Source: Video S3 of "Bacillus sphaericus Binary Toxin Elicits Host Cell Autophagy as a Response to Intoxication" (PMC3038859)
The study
The authors use MDCK dog kidney epithelial cells engineered to express Cpm1, the mosquito gut receptor for Bin, a two-part toxin (BinA and BinB) used against mosquito larvae. They study how the toxin affects the inside of cells and how this depends on culture conditions.

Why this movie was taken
To follow individual living cells exposed to toxin under starvation. The cells are in nutrient-free medium (EBSS), which the authors use to induce autophagy, with BinA and BinB in equal amounts (50 nM) present throughout, at 37°C. It is a single panel of transmitted light with a phase-contrast appearance; no fluorescent marker is mentioned or seen, so grey levels report cell shape and optical density only. The movie starts 20 h after toxin addition; frames are 15 min apart (17 frames, so about 4 h). There is no printed clock or scale bar.

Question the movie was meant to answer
How do the shape, behaviour and internal appearance of individual toxin-treated, starved cells change over time, if at all, and do cells differ from one another?

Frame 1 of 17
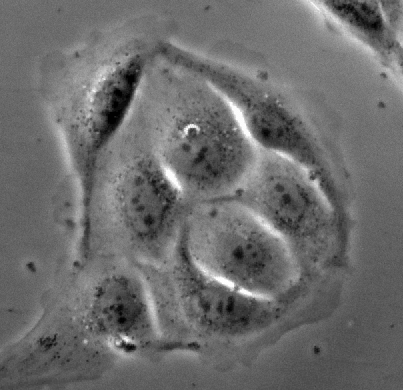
This is a small island of MDCK kidney epithelial cells, roughly eight, which normally adhere through lateral junctions and spread at free edges by actin-driven lamellipodia. Here they carry Cpm1, the mosquito gut glucosidase that, in other work, is held at the cell surface by a GPI anchor and bound by BinB, which recruits BinA. Bin is known to permeabilise membranes and, in Cpm1-expressing MDCK cells, to induce large cytoplasmic vacuoles. Nutrient-free EBSS adds a second stress: amino acid loss relieves mTORC1 inhibition of autophagy, so cells recycle cytoplasm through lysosomes. The movie asks how individual cells fare under both.

After 20 h the cells have kept their architecture. Most are well spread, their nuclei hold distinct dense nucleoli, neighbours still abut along bright borders, and thin lamellae extend from the island's margin. Small dense granules crowd around the nuclei; they could be mitochondria, lysosomes, autolysosomes or lipid droplets, which phase contrast cannot separate. I see no field of large, clear vacuoles; one cell has a single bright-rimmed body beside its nucleus, possibly a vacuole or something on its surface. The cells already differ: one at the edge is narrow and optically dense, so probably thicker or more contracted than its flat neighbours.

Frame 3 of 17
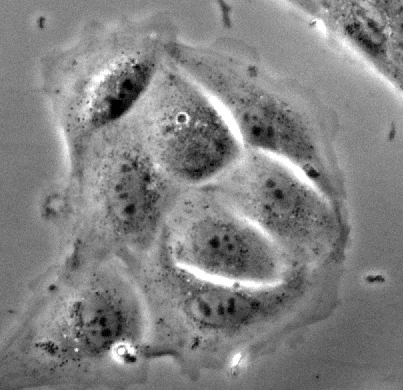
The most telling change is in the central cell carrying the bright-rimmed body. Its nucleoli, including an elongated one, persist 15 minutes in, but by 30 minutes they have given way to mottled, granular density, while the cell body looks darker and more compact. Its neighbours keep sharp nucleoli, so defocus of the whole field is unlikely. Loss of nucleoli at this speed fits mitotic entry, when Cdk1 shuts down rRNA transcription and chromatin condenses, although I cannot resolve chromosomes. Toxin or starvation stress, or the cell thickening over its nucleus, could also explain it; rounding and division would settle the matter.

The dense edge cell has pulled in its long trailing process and become a more compact oval, probably through actomyosin contraction, yet a wide thin lamella still surrounds it. Elsewhere the cells stay spread and joined while their margins remodel, so they are still motile. The ringed body has not visibly grown, and no wave of large vacuoles has appeared.

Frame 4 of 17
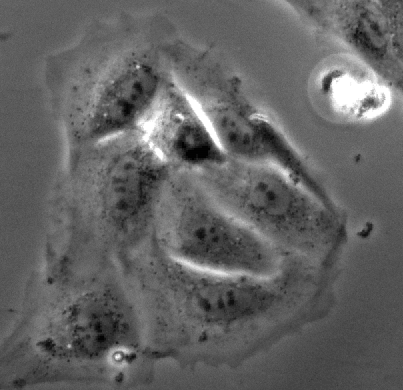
The central cell, whose nucleoli had just disappeared, has contracted sharply in 15 minutes: its body has drawn into a small, very dense wedge, with bright, irregular edges where it pulls away from or thickens against its neighbours. This fits mitotic rounding, when actomyosin tension rises and adhesions shrink, but the cell is still angular and I see no clear chromosomes, so collapse from toxin or starvation injury is equally possible. The ringed body has become an indistinct bright spot, with no sign that it swelled.

The adjoining cell at the free edge has withdrawn its lamella and bunched cytoplasm into a thick, dense margin, yet keeps its nucleoli. In contrast, the formerly dense oval cell has flattened and its nucleoli are clearer, so its contraction was reversible rather than a step toward death. The remaining cells stay spread and joined. A large, highly refractile body now lies beside the neighbouring island, probably a rounded or detached cell, though its origin is not seen.

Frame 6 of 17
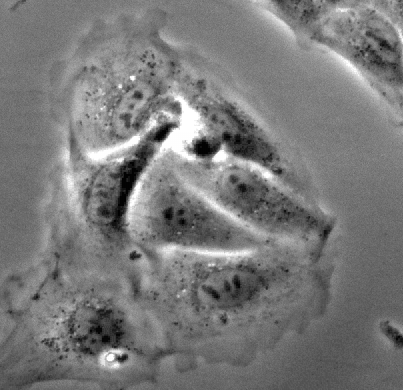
The central cell rounds up and is probably starting to divide. By 60 minutes it has drawn its angular wedge into a dome with one dense mass to the side, so it is thick and holds little of the substrate. By 75 minutes the dome has given way to an irregular, strongly refractile body: a small dense mass lies against the right-hand neighbour, and across a bright gap a second dense lobe faces it. Rounding half an hour after its nucleoli vanished, then two separated masses, fits anaphase or cytokinesis. However, I see no metaphase plate or furrow, and a dying cell being squeezed out could also look uneven, so paired respreading should decide.

The left-hand lobe lies at the tip of a long dense ridge along the left-margin cell. The ridge itself was already there at 60 minutes as that cell's thickened edge, perhaps from actomyosin contraction, but a slight constriction separates the new lobe from it, so the lobe may belong to the dividing cell. The left-margin cell keeps its nucleoli. The free-edge cell has spread its thickened margin out again, another reversible contraction. No large vacuoles have appeared. The refractile body near the other island was gone by 60 minutes, so it was probably loose and drifted off.

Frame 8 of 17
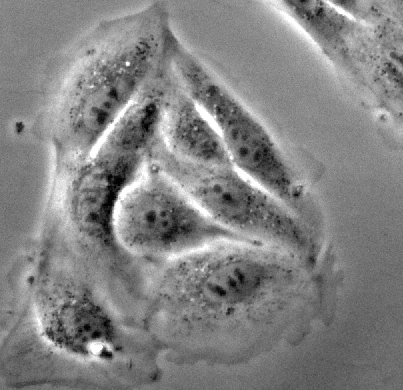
The central cell has most likely divided rather than died. By 90 minutes two compact, dense bodies flank a bright cleft where it had rounded up, and by 105 minutes both have thinned and spread into small cells between their neighbours. Death and extrusion would not normally be followed by such paired respreading. Vanishing nucleoli, rounding, two dense masses, then two flattening cells fits mitosis, with adhesions rebuilt as Cdk1 activity falls. The right-hand cell now holds several small dense specks, possibly re-forming nucleoli. The left-hand cell grew from the lobe at the end of the ridge; its lower end still merges with the left-margin neighbour's thick edge, so that border is the least certain. If this reading holds, at least one cell completes division despite toxin and starvation, and neither daughter shows large vacuoles as it respreads.

The triangular neighbour has pulled back from the island's centre, rounding one side and narrowing the other into a tail, yet keeps its nucleoli. The cell near the lower-left margin has contracted, with a brighter, thicker edge. Large clear vacuoles are still absent.

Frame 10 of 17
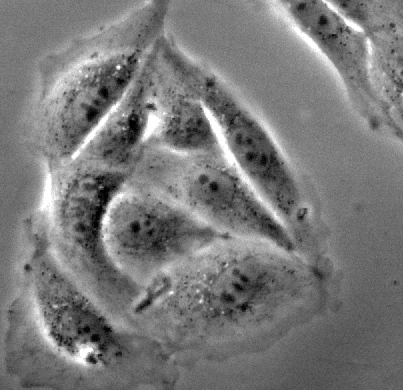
The dividing cell's two presumed daughters are settling back into the sheet, which strengthens the mitosis reading. Both stay flattened over 30 minutes, and the right one has a compact, granular nuclear region with several dense clumps, as expected if nucleoli are re-forming and not yet fused into a few large ones. The left keeps a dense patch beside its paler nuclear region. The bright cleft between them shortens into a small wedge, probably a thick or raised contact that is still remodelling. The cell below, with two nucleoli, has broadened beneath them.

The triangular neighbour is relaxing: its tail shortens and its bright edges soften as it spreads, so its retraction was reversible too. The upper-left cell does the opposite, drawing its thick body in from the free edge behind a thin lamella, with nucleoli intact. A hairpin-shaped dense structure appears beside the large lower cell, either a membrane fold or debris. Bright perinuclear granules remain small, and no large vacuoles form.

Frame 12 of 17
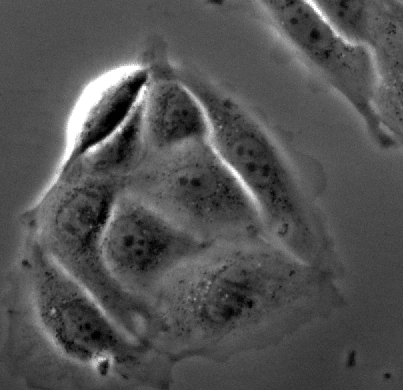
The cell at the island's upper-left edge contracts abruptly. At 150 minutes it is narrowing but still shows nucleoli; by 165 minutes its lamella is gone and its body is a thick, dense spindle with an intense halo. Actomyosin contraction with loss of adhesion probably drives this. Earlier contractions reversed, but this one is stronger. Its nucleoli are no longer resolvable, perhaps just because the cell is thick, so mitotic entry, toxin or starvation injury and temporary retraction all remain possible. The island's upper process also shortens to a stub, and the margin below the contracted cell is drawn straight, as if under tension.

The left-margin cell's nucleus changes too: its row of nucleoli becomes mottled at 150 minutes and only two blurred patches remain at 165, although the triangular cell beside it keeps sharp nucleoli. That could be early nucleolar breakdown before mitosis, stress, or simply the nucleus tilting.

The division reading strengthens: the bright wedge between the presumed daughters is lost, the left one shows a pale nucleus with a nucleolus at 150 minutes, and the right one has a few discrete nucleoli by 165, consistent with reassembly. The triangular neighbour's border keeps softening. The hairpin structure vanished within 15 minutes and a similar one briefly lay over another cell, so it was probably drifting debris. Large vacuoles remain absent.

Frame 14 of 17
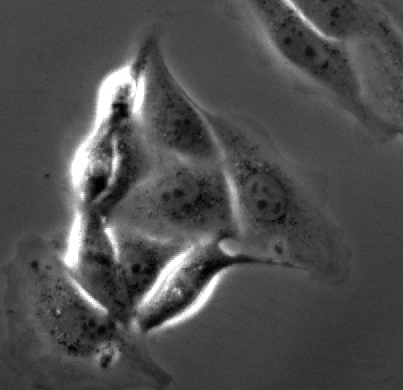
Strong rounding has spread to several cells, and the upper-left cell is probably dividing. It first shortens to a haloed oval, then by 195 minutes stretches into two lobes, each with a dense clump at some distance from the other and a thin waist between them. A bright line separates it from the presumed left daughter of the first division. Two lobes with one clump each fit anaphase or cytokinesis, though I cannot resolve chromosomes, and an injured cell contracting unevenly is not excluded.

The large lower cell also changes sharply: within 15 minutes it withdraws its broad lamella, leaving short tethered arms, and by 195 minutes it is a thick, haloed spindle with a thin tail still attached to the right-hand cell. Its nucleoli are lost in the thickness and small bright granules cluster inside it, so mitotic rounding is at least as likely as contraction outpacing adhesion. The left-margin cell narrows as well; its nucleoli are no longer distinct and a dense band crosses it, which could be condensing chromatin or a fold of thick cytoplasm.

Other cells respond oppositely: the right-hand and lower-left cells flatten and spread their lamellae, and the central cell with two nucleoli keeps them clear. A smooth, pale oval sharpens at the lower cell's junction, perhaps an intercellular gap, a bleb or a vacuole. Widespread vacuolation is still not evident.

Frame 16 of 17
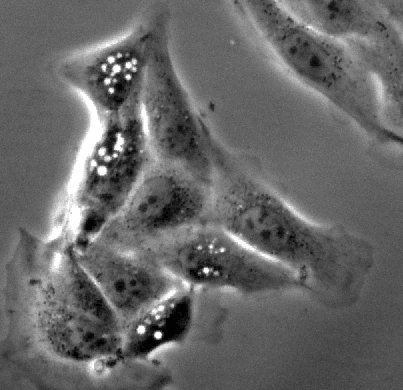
Vacuolation has finally begun, and only in some cells. At 210 minutes the lower of the two upper-left cells already holds about six round, phase-bright bodies, probably swollen fluid-filled vacuoles, while its presumed sister is still rounded and haloed; one of the lower pair shows smaller bright bodies. By 225 minutes four cells have clusters of roughly eight to thirteen, the largest about as wide as a big nucleolus. Neighbours with sharp nucleoli have none, so defocus is unlikely. Swollen autolysosomes or endosomes are plausible sources, but lipid droplets are not excluded without markers.

These cells are most likely two pairs of sisters. The two-lobed upper-left cell separated into two, and the lower spindle became two bodies joined by a narrow neck, then two distinct cells. Vacuolation thus closely follows division here. Membrane recycling falls from prophase and restarts during anaphase and cytokinesis in other mammalian cells (PMC2198941), so resuming traffic could contribute. But neither daughter of the first division, nor any other respread neighbour, shows such a burst.

The left-margin cell seems to be the rounded, haloed one holding a dense bar, perhaps a metaphase plate, beside a thinner second bar. By 225 minutes two unequal dense bodies remain, and a small vacuole-free cell with dense nuclear clumps is visible between the triangular and lower-left cells. That cell could be a daughter, but its origin is not resolved. The pale junctional oval has gone, so it was not a lasting vacuole.

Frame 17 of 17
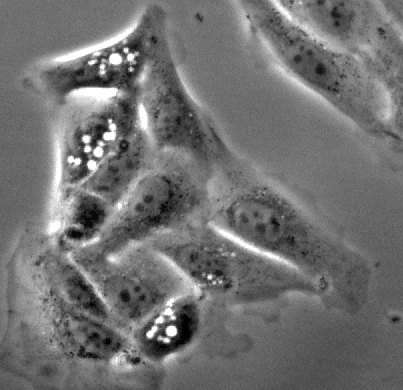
Vacuolation is persisting without visibly killing the cells, and its course now differs between sisters. In the lower pair, the cell at the junction has spread, its nucleoli are sharpening, and its vacuoles look fainter, the largest about 30% narrower than 15 minutes before. Its presumed sister stays compact and dense, with a tight cluster of large vacuoles. The first may be resorbing or exocytosing fluid, or flattening may simply lower the vacuoles' contrast.

The upper pair goes the other way while respreading. The two cells pull apart across a bright gap, and the upper one's largest vacuole is about 40% wider than before, as swelling or fusion would produce. The lower one flattens, so its vacuoles spread out but stay large. A thin border separates it from a vacuole-free cell with nucleolus-like specks, probably the first division's left daughter. That division's daughters therefore stay free of large vacuoles over two hours after dividing, so division alone does not explain vacuolation.

The left-margin site still shows a larger dense, granular body beside a smaller one, so a slow or faulty division and condensation from injury both remain possible. The small cell below it now has a clearer nucleus with dense clumps and no large vacuoles. The other vacuole-free cells keep nucleoli, and none visibly lyses by 24 h.

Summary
These MDCK cells carry Cpm1, which binds BinB and so recruits BinA. In receptor-expressing MDCK cells Bin forms pores and induces autophagy (PMC8402332), while amino acid loss in EBSS also promotes autophagy. After 20 h of both, the cells were still spread, joined and motile, and most had clear nucleoli. Several contracted and respread within about an hour. The central cell lost its nucleoli by 30 min, rounded at 45–60 min, showed two dense masses by 75 min and became two respreading cells at 90–105 min, most likely by mitosis. The upper-left cell rounded from about 165 min and was two-lobed by 195 min; the large lower cell rounded at 180–195 min and was two bodies by 210 min. Each probably also divided. Vacuoles, or at least round phase-bright bodies, were clear at 210 min (23.5 h) in one cell, with smaller ones in another, and by 225 min filled four cells, forming two presumed sister pairs. At 240 min these pairs were respreading; one cell's vacuoles looked reduced and another's largest had grown. Neighbours stayed free of large vacuoles, and no cell visibly lysed. The left-margin cell blurred its nucleoli and rounded; whether it divided is unresolved.

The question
Partly answered. The cells do change and do differ. Frames 1–14 show reversible contraction, probable division and no widespread vacuolation; frames 15–17 show rapid vacuolation in four cells, apparently newly divided, beside vacuole-free neighbours. Two of three probable divisions led directly into vacuolation, but neither daughter of the first did so, and the possible products of the left-margin cell show none, so division is neither shown to be the cause nor sufficient. The same study's fed, toxin-treated movie (Video S2) shows the same order, rounding, two daughters and vacuoles within about 15–30 min, so starvation is not needed for it. Without a toxin-free control I cannot assign the response to Bin, and without markers I cannot identify the bodies or measure autophagy here. The movie also covers only one small island and ends too early to show recovery.

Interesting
1. Vacuolation appears tied to mitotic exit. The sequence recurs in the study's fed cells (Video S2) and in cells given labelled toxin (Video S4), although both clips were chosen to show it. Membrane recycling falls in early mitosis and restarts before abscission in other mammalian cells (PMC2198941), which could let internalised vesicles fuse and swell. Confidence is moderate to high for the association, low for cause. Track many cells with H2B and LAMP1 reporters, with and without toxin, and compare cells held in G2 by a CDK1 inhibitor.

2. Mother cells may be primed. The upper-left and large lower cells held small bright perinuclear granules at 135 min (frame 10), and the lower one kept them while rounded. In Video S2 one mother also gathered bright bodies before cleavage, and in Video S4 the toxin label brightened beside the vacuoles as they formed. Daughters might inherit and enlarge toxin-loaded or autophagic compartments. But the first mother, whose daughters did not vacuolate, and an undivided lower-left cell had similar granules, so confidence is low. Follow labelled Bin, LC3 and a lipid-droplet dye through division.

3. Presumed sisters differ. At 240 min the spread lower sister had small, faint vacuoles, about 30% narrower at most than 15 min earlier, and the compact one large, bright vacuoles. This could mean unequal inheritance or faster resorption; flattening could also lower contrast. Confidence is moderate for the difference, low for its cause. Measure vacuole volume in three dimensions, with fluid-phase dextran, for many hours after division.

